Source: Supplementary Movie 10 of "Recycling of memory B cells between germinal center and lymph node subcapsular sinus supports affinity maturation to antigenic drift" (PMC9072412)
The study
The authors immunize mice in the foot, image the draining popliteal lymph node, and ask where B cells that come out of germinal centers (GC) go and what guides them.

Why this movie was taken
To look at GC-derived B cells together with freshly arrived antigen. It is a 3D light-sheet view of a live, explanted node, 8 days after immunization (rabbit IgG, per the methods). Mice are S1pr2-CreERT2 Ai14 (the movie legend prints S1PR1), given tamoxifen 2 days earlier, so cells that expressed S1pr2, and their descendants, make tdTomato (red). Green is Alexa488-labelled immune complex injected into the foot 10 min before (methods: 30 min); it marks antigen in the subcapsular sinus (SCS), the space under the capsule where lymph enters. The legend places the GC on the left. Single panel; the thin lines are a grid. No clock or scale bar is visible. The viewpoint changes, and whether real time also passes is unclear.

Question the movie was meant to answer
Where are the red cells relative to the GC and the green immune complex?

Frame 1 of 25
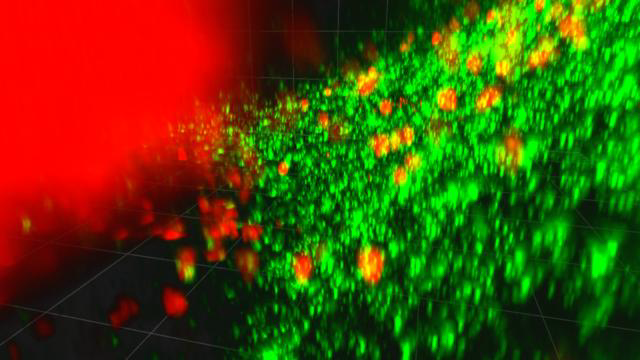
A lymph node draining the foot is eight days into its response to immunization, when germinal center (GC) B cells are dividing, mutating their antibody genes and being selected for antigen binding. S1PR2 helps hold these cells in the GC, so the S1pr2-driven tdTomato label, switched on two days ago, stays with a cell and its progeny even after they leave. The GC appears as the dense, saturated tdTomato mass in which single cells cannot be resolved.

Outside it, individual tdTomato-positive cells lie scattered, some clustered just beyond the GC edge and others well away among the immune-complex puncta. Most are probably GC-derived B cells, although follicular helper T cells can also express S1pr2. The complexes arrived by lymph within minutes and form a broad, speckled layer marking the subcapsular sinus region. From other work, macrophages lining this sinus capture such complexes and display them to B cells, which carry them into the follicle.

So labelled cells already share a territory with incoming antigen. Several show both signals, which could mean bound complex or merely overlap along the line of sight; other viewpoints should help separate these. One frame cannot show the cells' routes or what guides them.

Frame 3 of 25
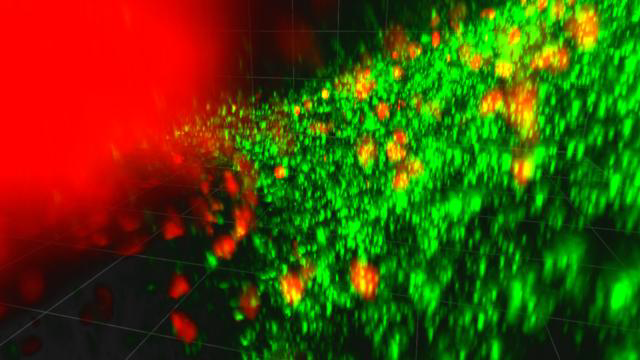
The labelled cells are probably crawling, and this looks like real elapsed time rather than a moving viewpoint: the grid stays fixed while tdTomato-positive cells shift relative to one another and change outline. Those clustered just beyond the GC edge regroup, several becoming elongated, as expected of amoeboid lymphocytes probing reticular fibres and neighbouring cells. A cluster among the immune complexes rearranges too, and a large elongated patch, probably several overlapping cells, appears farther from the GC. No common direction toward or away from the GC emerges. The nearest cells and complexes shift together, by about a cell width, which suggests tissue drift toward the viewer.

The immune-complex layer largely keeps its pattern, fitting complexes captured on sinus-lining cells better than freely flowing antigen. The double signal is less stable: a cell near the GC edge loses most of its overlap in one step, and two compact complex-positive bodies without tdTomato then lie on either side of it. No fixed deposit is visible at that spot, so the overlap was probably with a separate, perhaps mobile, complex-bearing body. Brief contact remains possible.

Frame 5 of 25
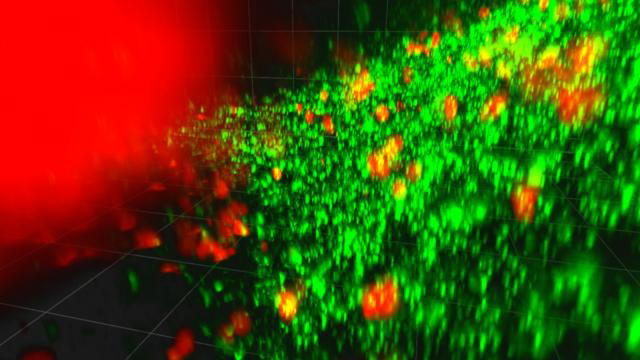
The labelled cells keep crawling through an antigen layer that moves only as a whole, and one of them works closely around a single large immune-complex deposit. The layer slides toward the viewer with its pattern intact, so the tissue is drifting. Beyond that drift, this cell, well away from the GC, still shifts by about its own length: it first lies over the deposit, then to one side, then past it, with the deposit at the end facing the cell cluster it was next to. The deposit stays in register with the neighbouring puncta throughout. A cell passing or touching antigen held in place, possibly on a sinus macrophage, therefore fits better than a cell carrying bound complex at one pole. In other work, memory B cells make frequent serial contacts with these macrophages and slow down near them (PMC6105623); real membrane contact is not resolved here.

Farther from the GC, several cells merge into a broad tdTomato patch, through crowding or line-of-sight overlap. Cells beside the GC edge regroup more tightly, most showing little complex. Movement still lacks a shared direction, so these frames reveal no guidance cue.

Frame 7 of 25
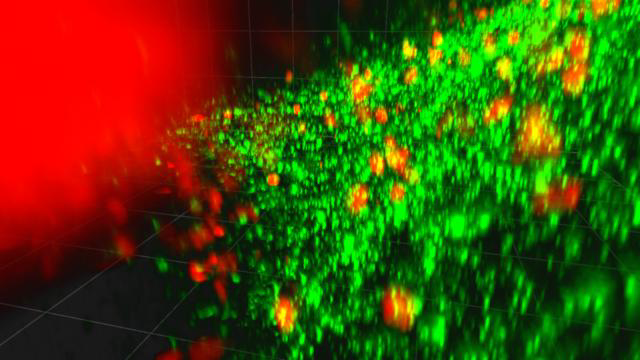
The labelled cells behave as individual crawlers that pause around antigen deposits, rather than carrying obvious loads of it away. Well away from the GC, the same immune-complex deposit keeps its place among neighbouring puncta, allowing for drift, while the labelled cell shifts to overlap it, then stretches out beside it. A fixed deposit or sessile complex-laden cell, possibly a sinus macrophage, still fits best. Lingering there would allow antigen sampling, but the overlap fades and the deposit is no dimmer, so nothing suggests substantial uptake.

Farther from the GC, the broad tdTomato patch separates into smaller bodies, supporting crowding of several cells, and another patch appears close to the same deposit. A group midway across the layer spreads apart, while a cell near the viewer lengthens, then compacts slightly farther from the GC, consistent with an amoeboid step. Cells beside the GC edge loosen and regroup, still with little complex, and no shared heading is apparent.

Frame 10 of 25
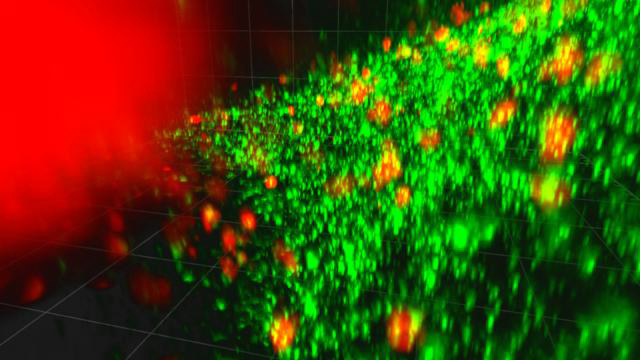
The labelled cells revisit antigen deposits without visibly removing them, which strengthens the reading of a fixed immune-complex patch. Well away from the GC, a tdTomato-positive cell moves onto the patch, then appears clear of it on the far side with little complex signal, leaving the patch bright and in place. By now labelled cell material overlaps it again. If this is one cell, it is circling back; otherwise, successive cells are visiting the same deposit. Either would allow repeated antigen sampling, but overlap alone does not prove binding.

Motility differs between cells. Two cells near the viewer shift only with the neighbouring complexes, so they are nearly stationary, perhaps held by adhesion or antigen contact. The cluster beside the GC edge disperses instead: one cell appears to reach the fringe of the antigen layer, while others lie nearer the GC. This movement in both directions looks more like local exploration than a directed stream.

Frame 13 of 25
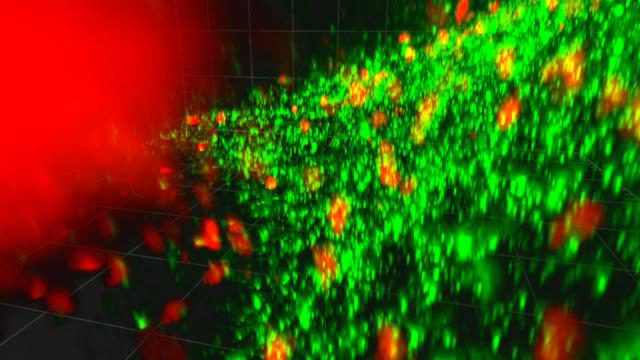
A labelled cell moves from the GC side into the immune-complex layer, the clearest outward travel so far. The cell that had reached the layer's fringe advances step by step, changing shape, and ends about two cell widths deeper among the complexes, well beyond tissue drift. Midway across the layer, a chain of labelled cells breaks up, and one elongated member comes to lie beside this traveller. One cell's journey does not reveal what guides it.

Well away from the GC, tdTomato-positive material overlaps the bright deposit, then lies just beyond it, then on its GC-facing side, and finally a large labelled body sits on the opposite side. A second fragment appearing first favours successive visitors over one turning cell. The deposit stays put and bright; small, unresolved antigen transfer remains possible.

Beside the GC, some complex is mobile. A compact, bright, tdTomato-negative body appears to run toward the viewer, several times faster than the drift, and is probably an unlabelled cell carrying complex. One labelled cell there also shows complex along one edge, strongest by frame 13, while neighbouring labelled cells show almost none; this could be a small carried load. More distinct cells appear nearby, but no crossing out of the GC is visible.

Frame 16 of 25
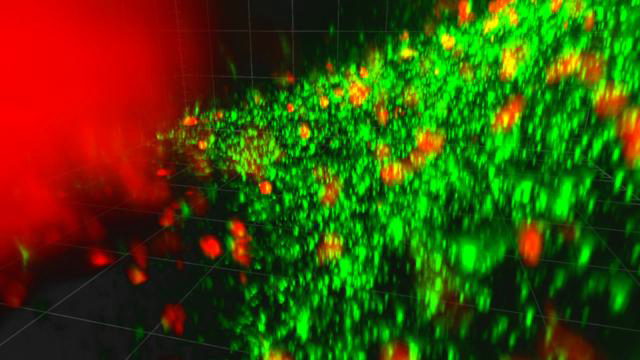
The labelled cells make brief contact with antigen and move on, at very different speeds. Far from the GC, beside a complex-poor pocket, an elongated tdTomato-positive cell narrows and its tip overlaps the same bright deposit that cells approached earlier; the overlap is lost in the next step and the deposit remains. That fits transient probing better than stable adhesion or bulk removal, though the tip may simply have passed in front.

A broad, dim tdTomato mass spreads across the pocket and gives way to one compact, brighter cell with fragments nearby. Probably several cells close to the viewer crossed and dispersed; identities are lost, so this does not show one cell spreading or dividing.

The cell that had entered the layer goes about one cell width deeper, then comes back by a similar distance, so it searches rather than keeps one heading. Farther from the GC, other labelled cells draw into a curved chain, perhaps touching. Beside the GC, the running complex-positive body probably leaves the view and another appears at the GC margin, while the labelled cell with complex at one edge keeps that signal as it changes shape. No shared heading emerges.

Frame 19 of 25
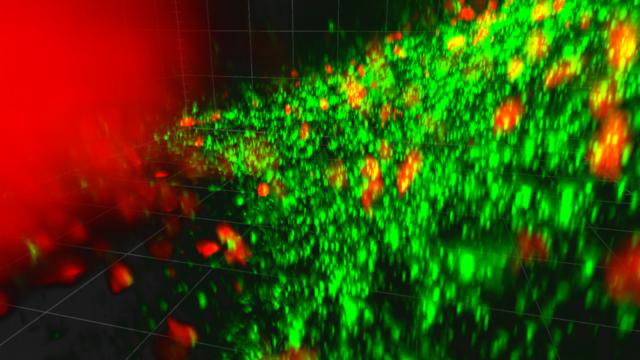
The labelled cells mix local probing with bursts of travel. The cell that had entered the layer from the GC side now runs along its margin toward the viewer and reaches the edge of the view, while the other cell near that margin only shifts and changes shape. Farther from the GC, the curved chain resolves into two separate elongated cells and a smaller body, so that contact, if real, was short.

At the complex-poor pocket, the compact cell gives way to dimmer, changing bodies as a large labelled mass passes nearby. The familiar deposit has no labelled cell over it through these steps and stays as bright, again without visible antigen removal. Farther from the GC, large labelled bodies overlap several bright puncta, but so dense a layer makes projection hard to exclude.

Beside the GC, where complexes are sparse, a labelled cell changes shape yet keeps a complex signal on one flank at every step. A load it carries, bound or internalized, now fits better than chance overlap, although a small unlabelled neighbour moving with it is not excluded. A complex-positive body at the GC margin barely moves. Headings remain mixed, with no visible return into the GC.

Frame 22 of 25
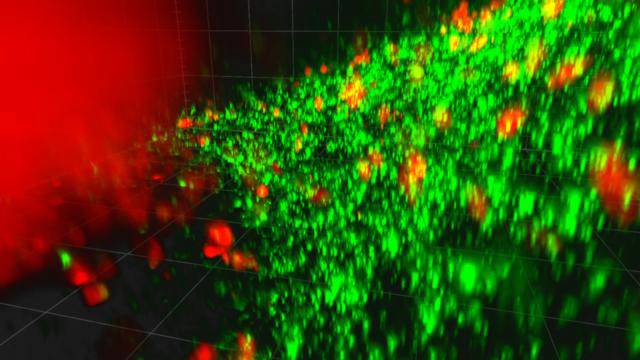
Some antigen now appears to travel with cells, although the main complex layer stays put. Beside the GC, a tdTomato-negative, complex-positive body advances steadily away from the GC until it abuts a labelled cell, far outpacing nearby puncta. It is probably an unlabelled cell carrying complex, perhaps a B cell, but any transfer is unseen. The labelled cell with complex at one edge moves toward the same site, and the signal stays on its rear flank at every step, strengthening the case for a small carried load.

At the complex-poor pocket, an elongated labelled cell overlaps the long-standing bright deposit for one step, then dimmer fragments lie below it; the deposit remains, as after earlier visits, again favouring brief probing or passage over bulk removal.

Midway across the layer, the two elongated cells converge and seem to touch, one reaching toward the other; they then overlap so far that they can no longer be told apart. Crowding in the line of sight could look the same. Cells at the antigen margin bunch up while one stretches into its fringe. Headings remain mixed, fitting local search.

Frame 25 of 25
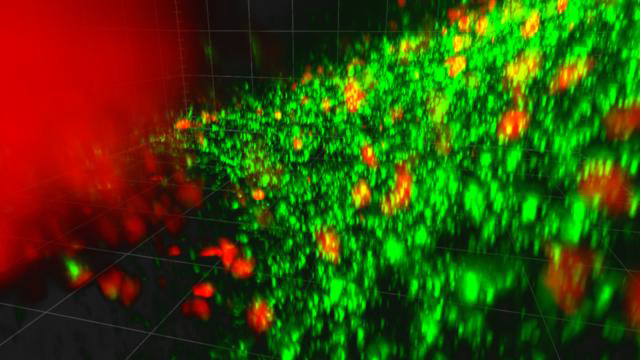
The labelled cells keep searching among captured antigen, and one makes a sustained run: midway across the layer, a tdTomato-positive cell moves toward the viewer over successive steps while nearby complexes barely shift. At the complex-poor pocket, labelled fragments give way to an elongated body beside the bright deposit, then a larger, dimmer one. One cell may be moving closer, or several passing; the deposit persists, as it has since the start, so bulk removal remains unsupported.

Beside the GC, the complex-positive body advances a little more, then stops and stays against or overlapping a labelled cell, favouring an encounter over chance crossing. Transfer is still unseen. The neighbouring labelled cell reverses its direction and still bears its complex signal, now nearer its lower edge. A signal that moves with the cell through a turn suggests a small carried load, either bound or internalized.

Overall, many labelled cells occupy the antigen-rich sinus region outside the GC, positioned to meet fresh complexes. Most are probably GC-derived B cells. One was seen moving outward into the layer, but mixed headings reveal no exit from the GC itself, no GC re-entry and no guidance cue.

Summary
Eight days after immunization, the GC is a dense tdTomato mass. Cells carrying the lasting S1pr2-driven label lie outside it, mainly in two places: a complex-poor zone beside the GC and the immune-complex layer marking the SCS region. Most are probably GC-derived B cells. Without a clock, times are frame numbers. Both populations are present at frame 1, so their exit was not seen.

Throughout, labelled cells change shape and neighbours while the antigen layer drifts toward the viewer as a whole, keeping its pattern, as expected if sinus macrophages retain the complexes. From frame 1 to 25, one deposit persists while labelled cells repeatedly overlap it (clearly in frames 2-4, 6, 8, 10, 14 and 20). In frames 8-14, a labelled cell moves about five cell widths from the layer's GC-facing margin into it, then turns back. Unlabelled complex-positive bodies move beside the GC, one in frames 11-14 and another in frames 19-25, which stops against a labelled cell. A labelled cell there keeps complex on one edge from frame 12 to 25. Cells thus search among captured antigen, with mixed headings and no visible bulk removal.

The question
The labelled cells lie outside the GC, both beside its edge and spread through the immune-complex layer far from it; frames 1, 5, 13, 19 and 25 all show this. A companion rotating view of a similar preparation shows the complexes as a thin sheet over the GC, with labelled cells in the gap and against the sheet, so the shared territory is probably real. The movie answers only partly whether cells are inside the sinus, just beneath it or bound to antigen, because the viewpoint is fixed and no sinus wall is marked. One cell moves outward into the layer, but none is seen crossing the GC edge, and no guidance cue is shown. The GC mass dims and its edge recedes, possibly through drift or bleaching, which is not evidence of cells leaving. GC origin rests on the label, which follicular helper T cells can share.

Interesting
First, some complex moves with cells beside the GC. Unlabelled bodies may be B cells ferrying antigen, and the labelled cell with an edge signal may carry its own small load; a companion movie of this study is described as showing macrophage-derived material at the rear of such cells. I am fairly sure of the movement and of the lasting edge signal, but not of carrier identity, uptake or transfer. Labelled naive B cells, a macrophage marker and higher-resolution imaging would test this.

Second, labelled cells repeatedly visit one deposit that persists (frames 1-25), much as memory B cells make serial contacts with sinus macrophages in other work (PMC6105623). They may sample antigen without removing much, though saturated signal would hide small losses. I am sure the deposit persists, less sure of contact. Comparing specific with irrelevant antigen, using calcium reporters and sorted-cell antigen measurements, would test sampling and uptake.

Third, some labelled cells linger while others run, and two elongated cells midway across the layer come together from frame 20 and stay close or overlapping. This could reflect different cell types, antigen arrest or chance crowding. I am fairly sure of the speed differences and unsure of true contact. Three-dimensional tracking with T-cell, memory and plasma-cell markers, against randomized tracks, would test these options.

